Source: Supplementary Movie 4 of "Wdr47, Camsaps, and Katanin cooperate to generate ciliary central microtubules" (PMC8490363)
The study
The authors use cultured mouse ependymal cells, which carry many motile cilia, to study how the central pair of microtubules inside the cilium forms. They test the roles of the protein Wdr47, the Camsaps (proteins that bind microtubule minus ends) and the microtubule-severing enzyme Katanin.

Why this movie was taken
It tests the CKK domain, the minus-end-binding part of each Camsap, in cells lacking Wdr47. Four panels side by side, all Wdr47-/-, left to right: Centrin1-GFP (negative control), GFP-Camsap1-CKK, GFP-Camsap2-CKK, GFP-Camsap3-CKK. Lentivirus was added at days -1, 2 and 5 relative to serum starvation, and cells were filmed live at day 10. The opening image, without a clock, appears to show GFP fluorescence in grey; the later view appears to be transmitted light of the same fields. Cyan arrowheads mark cells expressing the GFP proteins. Recorded at 140 frames per second, played at 10; the printed clock reads 693 ms in the last frame. No scale is given.

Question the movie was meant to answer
How do the cilia of the marked cells move in each panel, and does the motion differ between the control and the three CKK constructs?

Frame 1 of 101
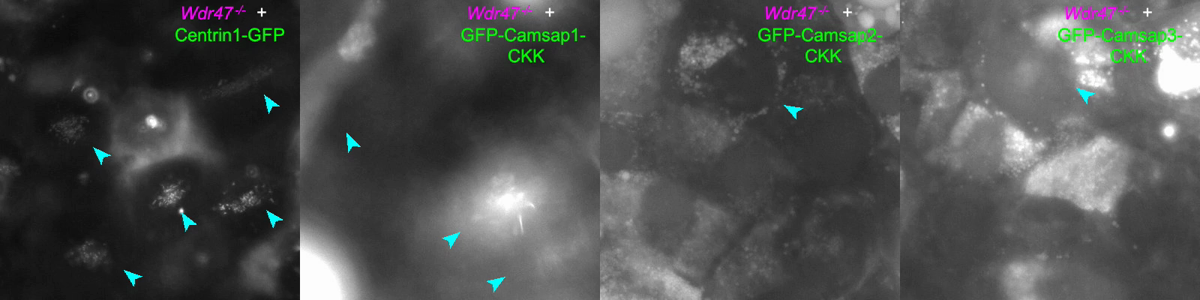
Mouse ependymal cells each carry a tuft of motile cilia rooted in a patch of basal bodies. Nine outer doublets grow directly from each basal body, and dynein slides them to bend the cilium. The two central microtubules have no such template, so their minus ends probably need protection by Camsaps. The central pair helps regulate dynein, allowing a planar back-and-forth beat; in other work, losing it turns the whip-like beat of mammalian multicilia into a rotatory one, and Wdr47-deficient mice lack it (PMC12979858). All these cells lack Wdr47, so the experiment asks whether a Camsap's minus-end-binding CKK domain alone can change how their cilia move.

This still fluorescence view establishes which cells express each construct, not how they beat. Centrin1-GFP gathers into compact patches of puncta in the marked control cells, as expected for a centriolar protein at multiplied basal bodies, so these cells have entered the multiciliated programme. Camsap1-CKK brightly lights one marked tuft with straight projections, probably cilia, while the other two marked cells are dim. Camsap2-CKK is dim and granular beside its marker. The Camsap3-CKK marker points away from a dense bright cluster and into a larger, faintly and diffusely lit cell. Central pairs cannot be resolved here, so any rescue must be judged from the beat.

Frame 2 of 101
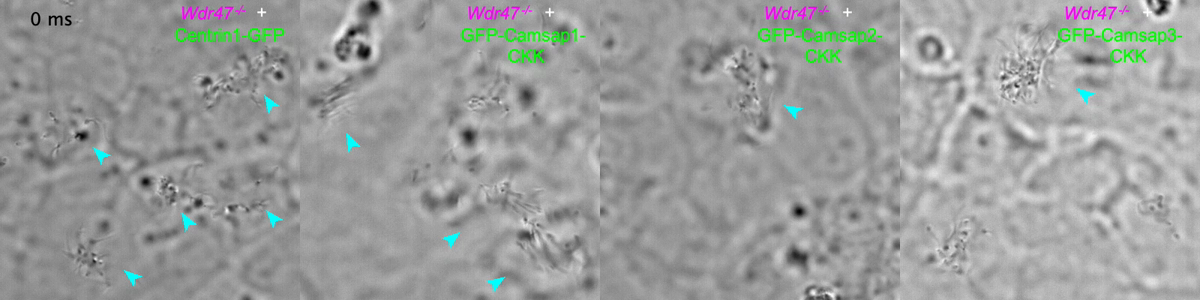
The view switches to transmitted light, which reveals the cilia themselves because they refract light whether or not they carry GFP. The Wdr47-lacking cells have therefore built ciliary tufts in all four cultures, so ciliary outgrowth can proceed without this protein, probably because the basal bodies template the outer doublets.

In the control, tufts lie over the Centrin1-GFP patches, matching basal bodies to their cilia. Camsap1-CKK cells hold some cilia in roughly parallel bundles, while the clearest tuft in the Camsap3-CKK panel splays outward. These are single instants in cilia that may be beating, so neither posture reveals a central pair or a rescue.

That Camsap3-CKK tuft stands on the faintly lit cell the marker points to; the bright cluster beside it overlies only blurred density without cilia. The Camsap2-CKK tuft stands over a rounded dark area, probably the nucleus, rimmed by granular CKK, so it plausibly belongs to the labelled cell, although no CKK can be seen in its cilia. Motion becomes measurable only from the next frames.

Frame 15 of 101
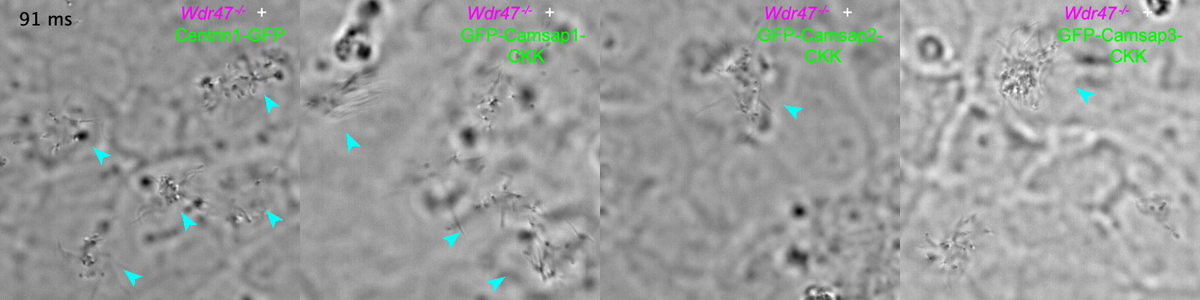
Dynein is bending these Wdr47-lacking axonemes in all four cultures, and the paths already differ. In the control, cilia circle their bases. In the smallest marked control tuft the tips lie on one side at 0 ms, on the opposite side by 35 ms and back again by 63-70 ms, about 15 turns per second; in the lowest control tuft a long curved cilium loops around at 49-63 ms. One-way circling is what loss of the central pair predicts.

The clearest Camsap1-CKK bundle instead keeps one slanted axis. Its cilia shorten as their tips probably tilt toward the viewer at 35 and 77 ms, and lie long and shallow at 49 and 91 ms, so a cycle takes about 42 ms, near 24 per second. The middle marked Camsap1-CKK tuft is slower: one hanging cilium appears at 14 ms and again at 84 ms, about 70 ms apart.

The marked Camsap3-CKK cilia stand near-parallel at 21-28 and again at 63-70 ms, also about 42 ms apart, whereas its unmarked neighbour sweeps one way around at a slower pace. The Camsap2-CKK tuft changes shape quickly, but its path is unclear.

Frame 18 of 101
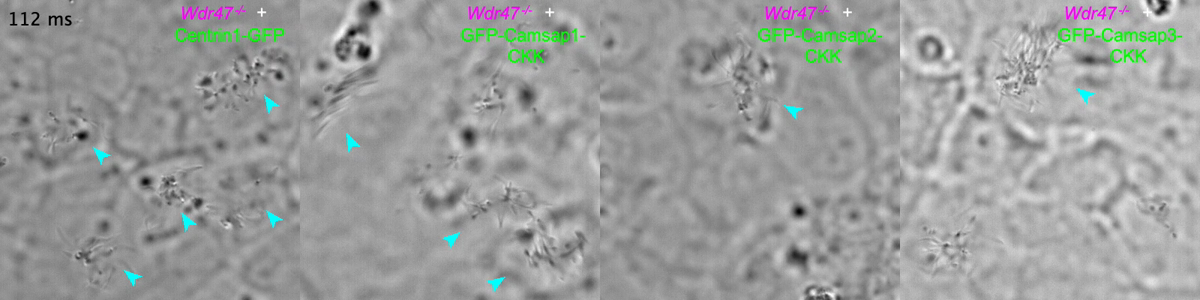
The Camsap1-CKK cell with the clearest bundle moves its cilia together: they extend at a shallow slant by 98 ms, bow into matching arcs at 105 ms and reach a steeper slant by 112 ms. Dyneins along many axonemes are therefore bending at nearly the same phase, probably helped by similarly oriented basal bodies and by fluid coupling. This looks like a shared sweep, but 21 ms is only half of the 42 ms cycle and one view cannot exclude a tilted rotation.

In the lowest marked control cell, curved cilia instead reach out on opposite sides at 98 ms and stay splayed, and in the smallest control tuft the tips slide around one side of their bases, continuing the same turn. No common stroke emerges because each cilium is somewhere else on its circle.

The marked Camsap3-CKK tuft, splayed at 91 ms, aligns by 105-112 ms, about 42 ms after its last alignment, while its unmarked neighbour spreads radially. Camsap2-CKK cilia fan out, their path still unclear. Whether CKK restores planar beating remains unresolved.

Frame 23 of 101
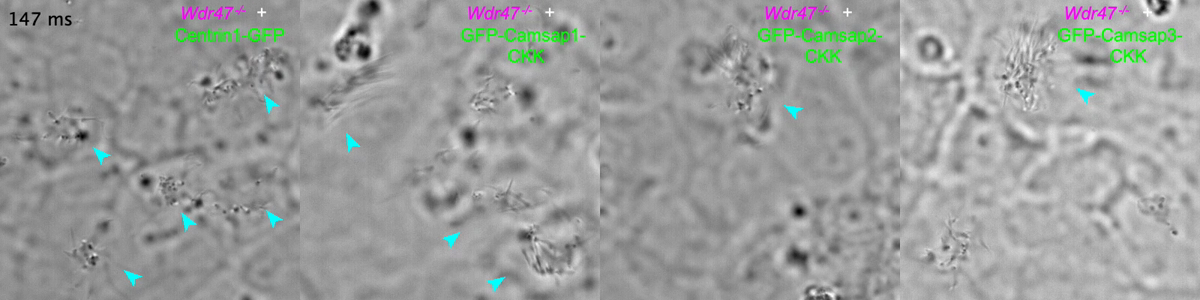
In the Camsap1-CKK cell with the clearest bundle, dynein drives the cilia through another shared excursion. They shorten into a steep bundle by 119-126 ms, as their tips probably swing out of the focal plane, then reach outward at a shallow slant by 140 ms and bow together by 147 ms. The bowed pose thus returns 42 ms after 105 ms, keeping the bundle near 24 cycles per second. Cilia of the lowest marked Camsap1-CKK cell, short and nearly end-on at 98 ms, also line up at full length by 126-147 ms.

The marked Camsap3-CKK tuft gathers, then extends in near-parallel by 147 ms, which strengthens the case for phase-locked cilia. Its unmarked neighbour never aligns this way and keeps sweeping around its bases.

In the smallest control tuft the tips complete a turn, reaching at 133 ms the pose they held at 63-70 ms. The lowest control cell draws its splayed cilia in and spreads them again without a shared sweep, while the Camsap2-CKK path remains unclear. Coordinated motion alone does not settle whether the Camsap1-CKK stroke is planar, but it already contrasts with the unshared circling of the controls.

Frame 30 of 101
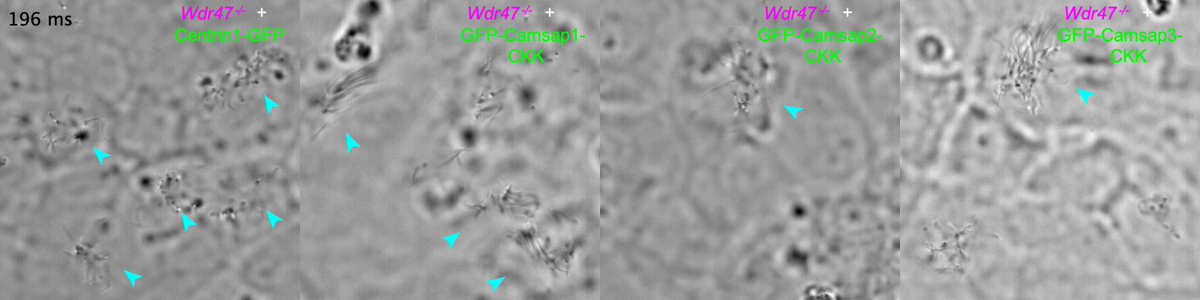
In the Camsap1-CKK cell with the clearest bundle, dynein drives another full cycle with nearly the same timing. Its cilia bow together at 147-154 ms, shorten into a steep bundle by 161 ms, reach out again at a shallow slant by 175-182 ms, and return to matching arcs by 189-196 ms. This supports a period near 42 ms, about 24 per second. Cilia that keep repeating the same sequence in phase suggest a regular dynein switching rhythm along similarly oriented axonemes. The bundle keeps its slanted axis, which leans toward a back-and-forth stroke, but the shortening means a tilted rotation still fits. The lowest marked Camsap1-CKK cell is slower: its cilia are short and end-on at 154-161 ms, about 60 ms after 98 ms, and long again by 182-196 ms.

The marked Camsap3-CKK tuft stands near-parallel at 154 ms, spreads and tilts by 175 ms, then realigns at 189-196 ms, a rhythm like the clearest bundle's. Its unmarked neighbour is radially spread at 182-196 ms, so the contrast between them returns.

The lowest control cell splays its cilia by 182 ms without a shared sweep, while the smallest control tuft carries its tips to the far side of their bases by 175 ms and onward around. Camsap2-CKK cilia shift, but their path remains unresolved.

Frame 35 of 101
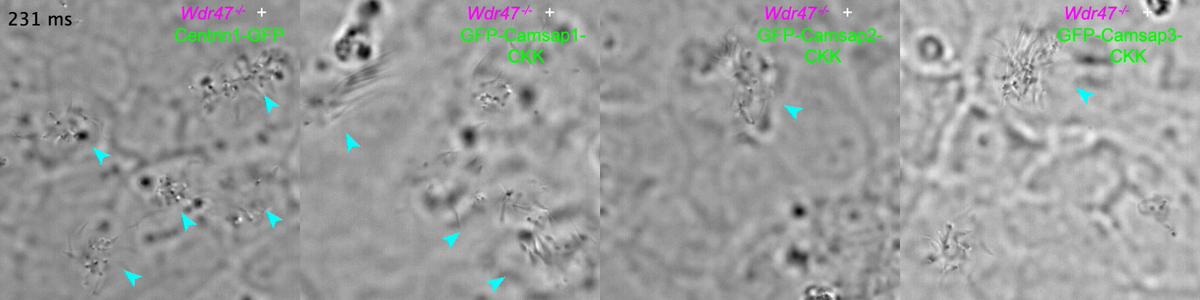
Dynein carries the clearest Camsap1-CKK bundle through another cycle on schedule: its cilia shorten into a steep bundle by 203-210 ms, reach out at a shallow slant by 224 ms and bow again at 231 ms, 42 ms after the matching pose at 189 ms. The outward and return paths differ. The cilia move from shallow to steep while long and bowed, but swing back to shallow while foreshortened, re-extending within about 14 ms. Such a loop is expected when stroke and recovery use different bend shapes, although a tilted rotation seen from the side would also produce one.

Cilia of the lowest marked Camsap1-CKK cell are short and end-on at 210-217 ms, about 60 ms after 154-161 ms, then parallel by 224-231 ms, so this cell is coherent too, on its own slower rhythm. The Camsap3-CKK tuft gathers by 210-217 ms and is re-extending along its usual axis by 231 ms. In the smallest control tuft the tips return at 203-210 ms to where they were at 133-140 ms, having gone around once; other control tufts keep reorienting without a shared sweep. The Camsap2-CKK path remains unresolved.

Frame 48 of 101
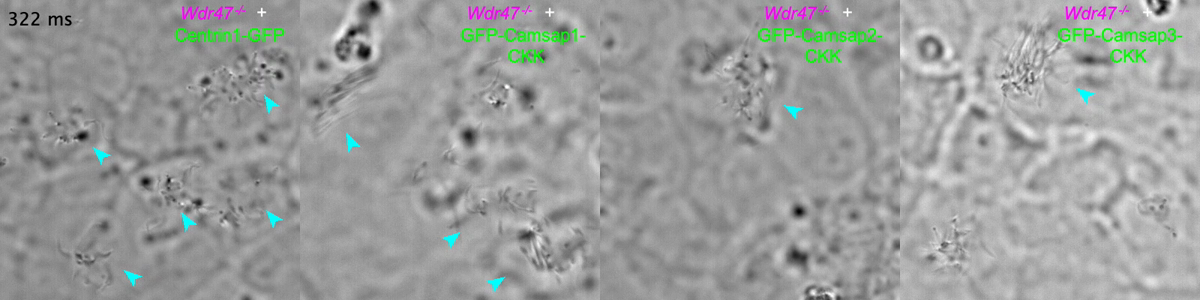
The clearest Camsap1-CKK bundle keeps its rhythm: its cilia stand nearly end-on at 245 and 287 ms, reach out at a shallow slant at 259-266 and 301-308 ms, and bow between. Dynein switching still fits a cycle near 42 ms, with the cilia in phase.

The lowest marked Camsap1-CKK cell keeps its long cilia pointing to one side of their bases. They are short and end-on at 273 ms, about 60 ms after 210-217 ms, and lie long and parallel at 294-322 ms. A restricted sector favours a directional stroke over a wide rotation, though a tilted cone still fits, and the rhythm is clearly slower than the other bundle's. The Camsap1-CKK tuft between them radiates in several directions at 273 ms, and cilia at its edge circle slowly, so the construct's effect may vary between cells, or that edge may belong to a neighbour.

Camsap3-CKK cilia stand near-parallel at 238, 280 and 322 ms, one cycle apart each time. Some Camsap2-CKK tips flick outward at 252, 287 and 322 ms, a fast rhythm like the CKK bundles', without visible circling. In the smallest control tuft the tips are on one side at 245 ms, the opposite at 273 ms and back by 315 ms, so the control keeps turning at about 15 per second.

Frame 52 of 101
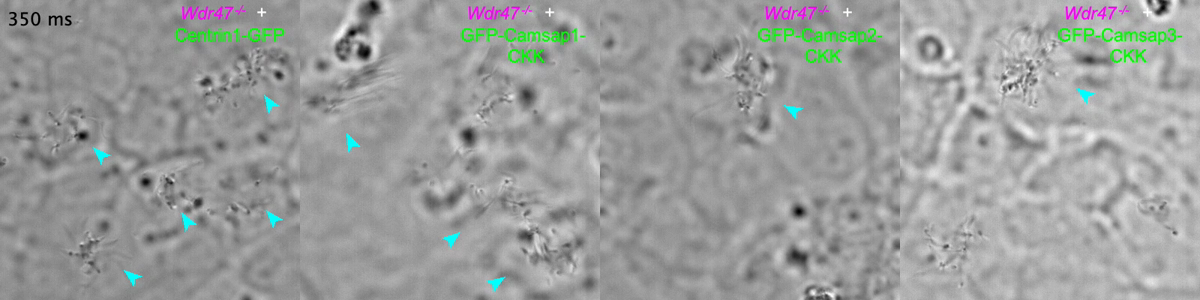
Dynein takes the clearest Camsap1-CKK bundle around the same loop. Its long, steeply slanted cilia at 322 ms stand nearly end-on by 329-336 ms, fan out in shallower arcs by 343 ms and reach full length at a shallow slant by 350 ms, exactly 42 ms after the same pose at 308 ms. The re-extension again takes only about 14 ms, so the fast return recurs from cycle to cycle. A stable loop fits a stroke with a distinct recovery bend, but also a tilted rotation. The lowest marked Camsap1-CKK cell also stands end-on near 336 ms, 63 ms after 273 ms, and recovers much of its length by 350 ms, its cilia still mostly biased to one side.

The marked Camsap3-CKK cilia, parallel at 322 ms, lose that order within 14 ms and are compact and spread by 343-350 ms. This is the half of their cycle in which they are always least aligned, so it does not weaken the case for phase-locked beating. In the smallest control tuft the tips pass at 336-343 ms the place they held at 266-273 ms, one more turn. The lowest control tuft contracts by 336 ms and spreads again, without a common sweep. Some Camsap2-CKK cilia align briefly at 343 ms, but their path remains unclear.

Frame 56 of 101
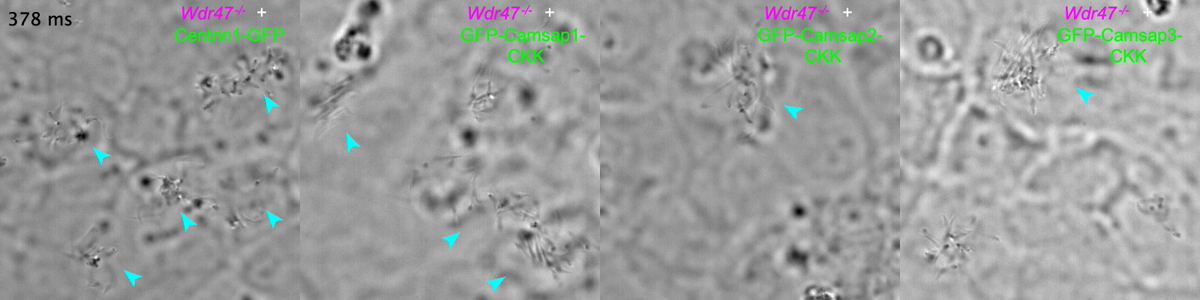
The clearest Camsap1-CKK bundle completes most of another dynein-driven cycle, now showing how it shortens. Its cilia draw together at a shallow slant by 357 ms and lie parallel and steeper at 364 ms. By 371 ms many appear as rows of dots, so they probably stand upright and are seen nearly end-on. By 378 ms they are re-extending with hooked tips, again about 42 ms after the foreshortened pose at 336 ms. A few curved cilia also appear on the opposite side of the patch at 371 ms, suggesting that the stroke may cross its bases; a tilted rotation still fits. Cilia of the lowest marked Camsap1-CKK cell stay largely aligned from 357 to 371 ms.

The Camsap3-CKK tuft regains near-parallel order at 357-364 ms, about 42 ms after 322 ms, then spreads; brief but recurrent, this fits phase-locked beating along one axis. Its unmarked neighbour is radial by 378 ms. In the smallest control tuft the tips slide around to the far side of their bases by 378 ms, still turning the same way, and the lowest control tuft contracts without a common sweep. The Camsap2-CKK path remains unclear.

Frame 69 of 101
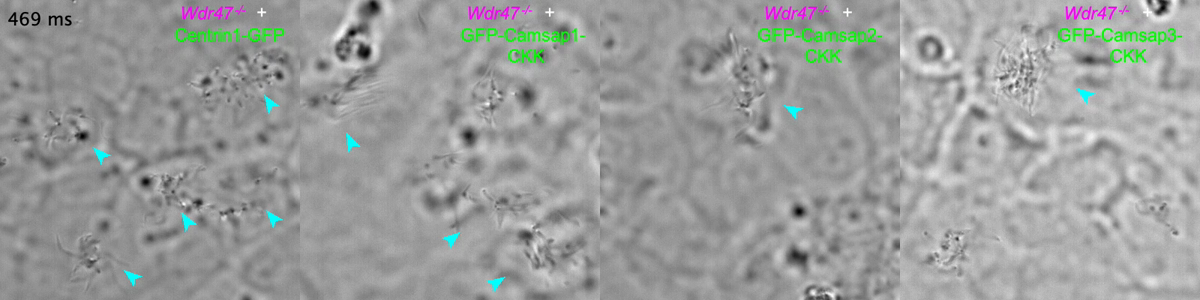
The lowest marked Camsap1-CKK cell now shows its own beat clearly. Its cilia slant together to one side at 378 ms, converge and stand nearly end-on at 392-399 ms, lie long again by 420 ms and are end-on once more at 455-462 ms. Dynein therefore cycles in about 60-63 ms, near 16 per second, slower than the clearest bundle. That bundle still fits 42 ms: it foreshortens into dots at 413 and 455 ms and lies long and shallow at 427 and 469 ms. Each tuft is coherent, but neighbouring cells keep separate clocks, so coupling seems stronger within a cell than between cells. The middle Camsap1-CKK tuft still points several ways, and cilia at its edge keep circling.

Camsap3-CKK cilia are near-parallel at 406 and again at 448 ms, supporting recurrent phase locking near 42 ms. In the smallest control tuft the tips are on one side at 385 and 448-455 ms and on the other at 406-413 ms, turning one way as before, and other control cilia splay at 469 ms without a common sweep. Some Camsap2-CKK cilia extend together then, but their path remains unresolved. Repetition is thus common to control and CKK cells; what separates them is that control cilia visibly go around.

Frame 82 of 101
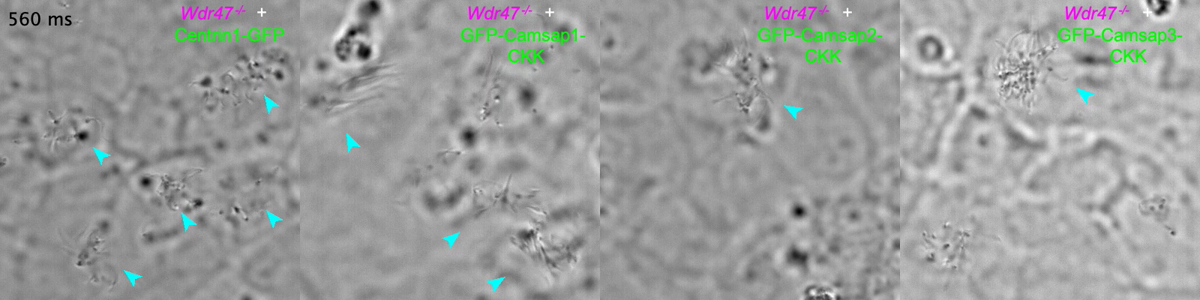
Dynein drives the clearest Camsap1-CKK bundle through about two more cycles without losing phase. Its cilia reach out at a shallow slant at 469, 511 and 553-560 ms. Between these poses they gather, then foreshorten into a steep, dotted bundle at 497 and 539 ms. Each return to full length takes about 14 ms, so the slow gathering and quick re-extension persist at 42 ms per cycle. A few short, curved cilia again reach across the bases at 497 ms.

The lowest marked Camsap1-CKK cell keeps its slower beat: its cilia are compact and end-on at 518 ms, 63 ms after 455 ms, and long and aligned at 532-553 ms.

The Camsap3-CKK tuft compacts at 476-483 ms, extends in near-parallel at 490-497 ms, compacts again by 518-525 ms, realigns at 539 ms and gathers by 560 ms, so the array keeps its 42 ms rhythm. One curved cilium at its flank, seen at 560 ms as at 77-84 ms, moves around separately and more slowly, so not every cilium has joined the array. In the smallest control tuft the tips return at 476-483 and 546-553 ms, still circling. The Camsap2-CKK path remains unresolved.

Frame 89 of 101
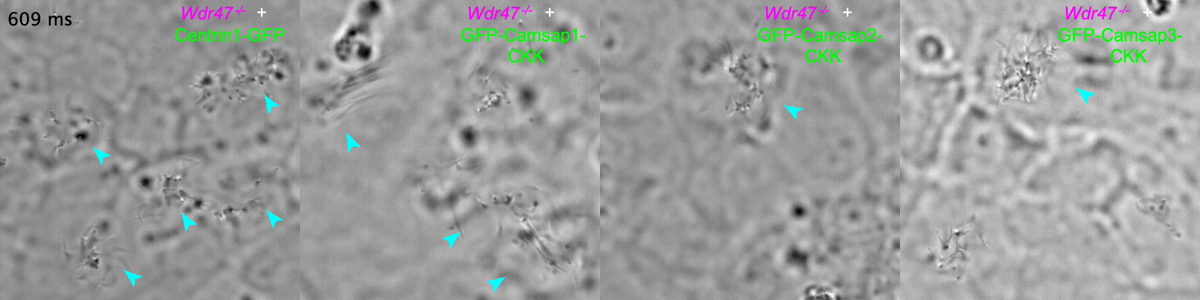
The clearest Camsap1-CKK bundle completes one more dynein-driven cycle on its usual 42 ms schedule. Its cilia lie long and shallow at 560 ms, gather and steepen by 574 ms, shorten into rows of dots at 581 ms, re-extend by 595 ms and match the starting pose at 602 ms, then bow at 609 ms. At 574 ms several segments appear beyond the opposite edge of the patch, so the stroke probably carries cilia past their bases before they stand upright. That modestly favours a stroke along one axis, though a tilted rotation is not excluded.

Cilia of the lowest marked Camsap1-CKK cell are bunched and end-on at 581 ms, 63 ms after 518 ms, then long and parallel by 602-609 ms, so this slower rhythm is also steady.

The Camsap3-CKK cilia become near-parallel by 581 ms, 42 ms after 539 ms, and spread again by 595 ms. Its unmarked neighbour never lines up in this way; its cilia go on sweeping around. In the smallest control tuft the tips reach the far side of their bases at 588 ms and are coming back around by 609 ms, and the Camsap2-CKK path remains unresolved.

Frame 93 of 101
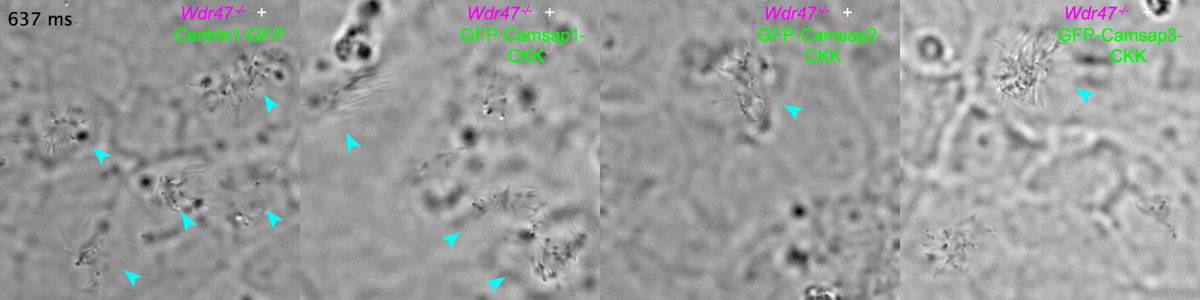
Dynein takes the clearest Camsap1-CKK bundle through most of another 42 ms cycle. Its cilia are long and bowed at 609 ms, steepen together at 616 ms, stand nearly end-on as a cluster of dots at 623 ms, re-extend by 630 ms and lie long and shallow at 637 ms. The foreshortened pose thus returns 42 ms after 581 ms, and re-extension again takes about 14 ms. Such a stable, asymmetric loop shows well-phased dynein switching across the tuft, but its path in depth remains unseen.

The lowest marked Camsap1-CKK cell keeps its cilia parallel through 623 ms, then shortens them together into an end-on cluster by 637 ms, close to 60 ms after 581 ms, so the compact pose is a phase of its beat and not a loss of order.

Camsap3-CKK cilia extend into a near-parallel array by 623-630 ms, about 42 ms after 581 ms, then fan out, strengthening recurrent phase locking; the unmarked neighbour never aligns. In the smallest control tuft the tips regain at 616 ms the place they held at 546 ms and move on around by 637 ms. Fine Camsap2-CKK cilia align briefly at 623 ms, but their path stays unclear.

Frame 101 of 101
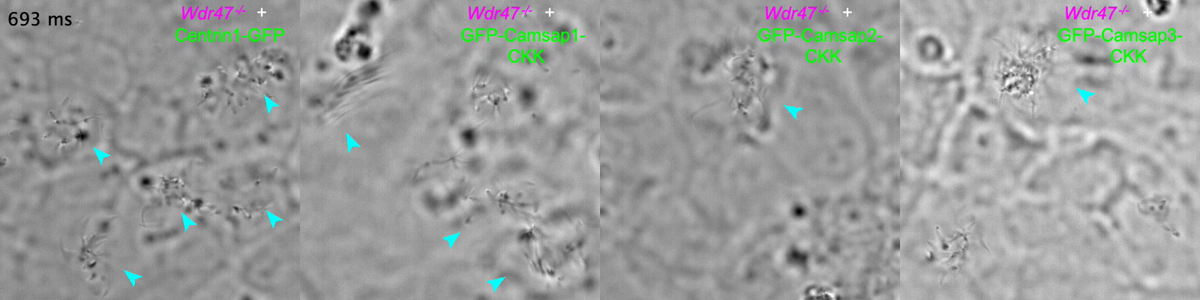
Dynein drives the clearest Camsap1-CKK bundle through a last full cycle on its 42 ms schedule. Its cilia lie long and shallow at 637 ms, bow at 644 ms, gather steeply by 658 ms, stand nearly end-on as dots at 665 ms, then regain their shallow reach by 679-686 ms. Cilia of the lowest marked Camsap1-CKK cell are end-on at 644 ms, aligned near 672 ms and shortening again by 693 ms, while the middle tuft remains disordered.

Camsap3-CKK cilia become near-parallel at 665-672 ms, again about 42 ms after their last alignment, then gather into a compact cluster by 693 ms. In the smallest control tuft the tips finish about their tenth turn, at the far side at 658 ms and back at 679-686 ms, and the Camsap2-CKK path stays unresolved.

Overall, control cilia circle one way around their bases at about 11-16 turns per second. Two of three Camsap1-CKK tufts and most of the Camsap3-CKK tuft instead swing in phase along one axis, and the Camsap2-CKK tuft beats near 24 per second without visible circling. This fits planar beating in CKK cells. A tilted path in depth is not excluded, and the central pair itself is not visible without electron microscopy.

